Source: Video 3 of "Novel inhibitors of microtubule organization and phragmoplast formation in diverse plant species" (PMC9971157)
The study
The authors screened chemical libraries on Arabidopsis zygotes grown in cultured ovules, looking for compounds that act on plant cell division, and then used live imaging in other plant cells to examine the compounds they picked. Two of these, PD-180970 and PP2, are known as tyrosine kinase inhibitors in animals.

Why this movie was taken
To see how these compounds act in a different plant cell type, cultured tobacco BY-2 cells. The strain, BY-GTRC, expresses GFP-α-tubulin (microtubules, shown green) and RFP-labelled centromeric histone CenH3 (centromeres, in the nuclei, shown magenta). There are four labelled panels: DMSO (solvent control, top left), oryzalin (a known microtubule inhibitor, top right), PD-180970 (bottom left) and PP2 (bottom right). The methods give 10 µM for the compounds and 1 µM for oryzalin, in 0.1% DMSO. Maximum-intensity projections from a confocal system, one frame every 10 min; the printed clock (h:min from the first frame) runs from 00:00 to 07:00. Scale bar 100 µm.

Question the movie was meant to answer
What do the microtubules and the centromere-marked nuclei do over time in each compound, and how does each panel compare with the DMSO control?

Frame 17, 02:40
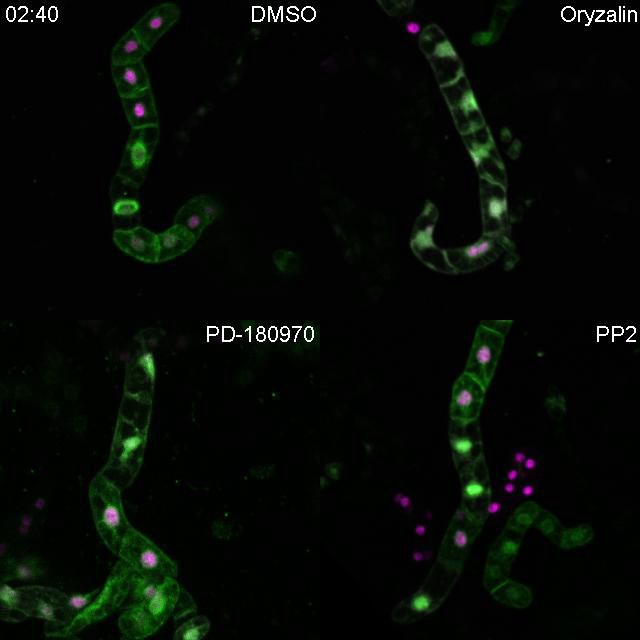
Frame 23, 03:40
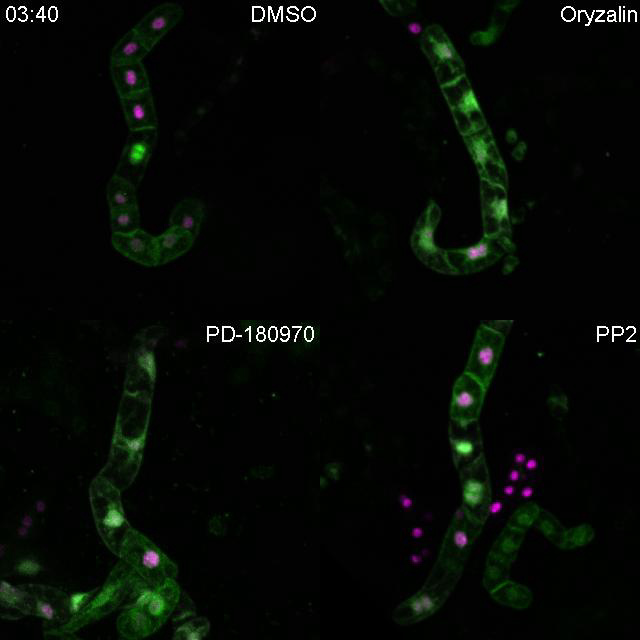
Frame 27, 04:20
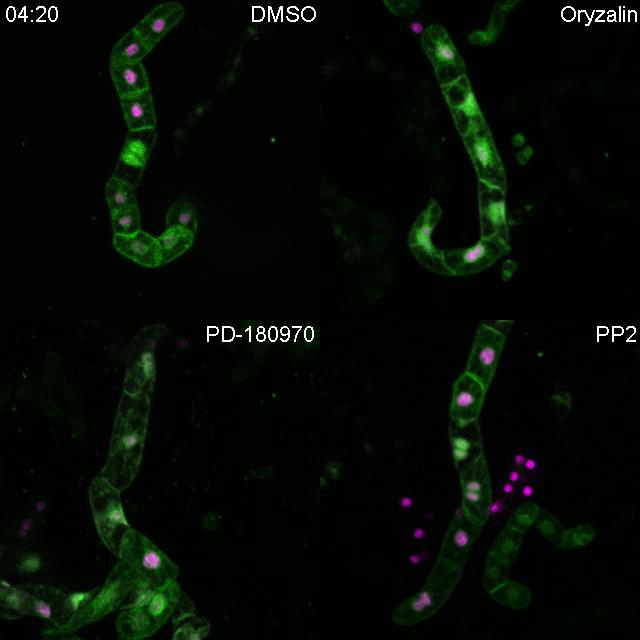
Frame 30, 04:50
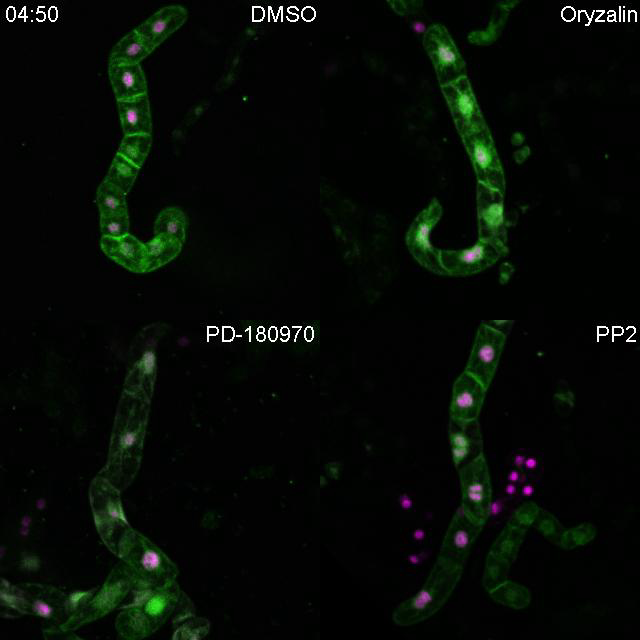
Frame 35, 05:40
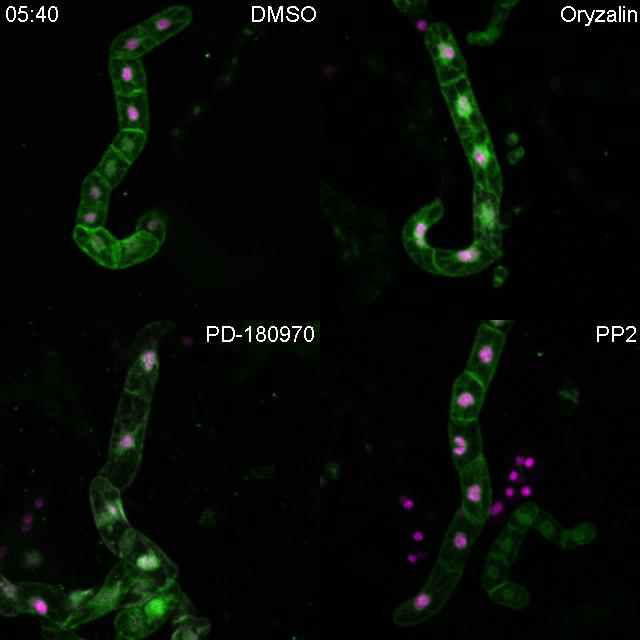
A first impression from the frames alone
In PP2 the split tubulin never re-gathers into a midzone plate. Seen: the second control cell's two tubulin bands (03:40) join within about 10 min into one transverse plate that spans the cell by 04:00. PP2 cells also reach a two-lobed stage (about 03:10-03:20 in the lower cell, 04:00 in the upper), but the lobes stay apart and fade around the two CenH3 sets. Established: a phragmoplast normally grows from antiparallel microtubules at the anaphase midzone, held by crosslinkers and kinesins. Inference: PP2 may block conversion of half-spindles into a bipolar midzone array, rather than later ring expansion or vesicle fusion. That points to a midzone microtubule factor, such as a phragmoplast kinesin or its regulatory kinase.

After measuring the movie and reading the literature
PP2-treated cells never build a full phragmoplast
In two of two tobacco cells dividing in PP2 here, the chromosome sets separate but no cell-wide microtubule plate (the structure that builds the new wall) is seen, as the authors already report; the order of steps read from this movie needs correcting.

A plant cell builds its new wall with the phragmoplast, two facing sets of microtubules between the separating chromosomes that form a disk and then spread outward. The reader noted that in PP2 the split tubulin never re-gathers into a plate.

What this movie cannot do comes first: with two PP2 cells and 10-min frames it cannot say whether a bipolar array forms briefly. The main outcome holds. Two of two PP2 cells make no cell-wide plate, while both control cells make a plate or ring. In the upper control the two bands become one bar in 10 min (midzone/pole 2.27) that widens from 16 to 27.5 px; PP2 cells peak at 1.22 and 1.12.

The order was misread. In the lower PP2 cell at 03:10-03:20 tubulin has one peak between two outer centromere peaks, and lobes follow at 03:30; the upper cell behaves much the same 50-60 min later. That central peak could be late spindle: a two-banded control cell also gives 1.22, and the ratio missed an obvious control ring (0.75).

Faster movies help but do not agree fully. In Video 4 two plates face each other, join, and shrink from about 70 to 45 px, while the control widens from 81 to 121 px. This was seen in 1 of 3 PP2 cells filmed at 30 s. In Video 5 tubulin gathers centrally and then spreads from 75 to 100 px as it dims, and in moss Video 8 from 48 to 89 px as it dims. I read those as diffusion, but the moss control dims too. All five movies opened lack a full phragmoplast in PP2, two of them judged only by eye at 10-min steps. An early stop, before a stable disk or ring, is the best reading (about 0.75).

Cause is untested here. A midzone kinesin or its kinase is the authors' own proposal: PP2 removes PAKRP1 and PAKRP1L from the midzone and lowers kinesin phosphopeptides, but the phospho-mimic does not restore it.

The paper already reports the result: this movie in Fig S1B, remnant central bundles in Fig 3C, zygotes in Fig 1, and the initiation-stage block in the text. A 2026 study of TIO kinase finds initials that never become a disk in 20 of 45 divisions, calls PP2 strikingly similar, and suggests TIO as target. What remains is a width and gap measurement in one cell. The finding is real in outline, published, and of low interest.

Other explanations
1) Reader's strict claim, no bipolar midzone array ever forms: about 0.12. For: 2 of 3 PP2 cells at 30 s show no clear facing plates (V5, V8); V3 central peak may be spindle. Against: facing plates in V4. Microtubule polarity was not tested by anyone here.
2) A phragmoplast forms and fails only during expansion: about 0.08. For: width rises in V5 and V8 PP2. Against: no ring in any PP2 cell viewed, brightness falls at once, V4 shrinks.
3) Normal plate missed between 10-min frames: about 0.03. Against: 0 of 3 PP2 cells filmed at 30 s show one, and no wall line follows in V3.
4) Focus, bleaching or display artefact: about 0.02. Against: summed green around the lower PP2 cell stays near 70,000 over frames 14-24 as shape changes (saturation makes this a lower bound to frame 20); seen in other movies.

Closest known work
Nearest: PMC9971157 (source, opened), same result, same stage, same proposed factor, with faster imaging. Left as new: only my width and gap numbers.
PMC13323771 (EMBO J 2026, opened at passages): loss of TIO/FUSED kinase in Arabidopsis roots; 20 of 45 divisions form no recognisable phragmoplast, initials dissolve into amorphous tubulin networks, multinucleate cells. It calls PP2 'strikingly similar' and speculates that PP2 blocks TIO. Differs: genetic, root cells, not PP2. It also finds total failure far rarer after class II kinesin-12 loss, which counts against kinesin-12 as PP2's only target.
PMC6747500 (review, opened at passages): kin12a kin12b microspores lack bipolar arrangement between nuclei; somatic cells divide normally.
PMC11074315 (alpha-Aurora and MAP65-3, abstract only): disk forms, transition to ring delayed.

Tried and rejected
Blob-box widths were contaminated by neighbours and replaced by profiles. The midzone/pole ratio failed its positive control in the DMSO lower cell (0.75 with a visible ring), so it is not used alone. The claim of narrowing in PP2 generally was dropped after V5 and V8 were measured. CenH3 peaks at cell centre were not used because of bleed-through. A search for other PP2 cytokinesis papers returned the source and the EMBO J paper as the relevant ones.

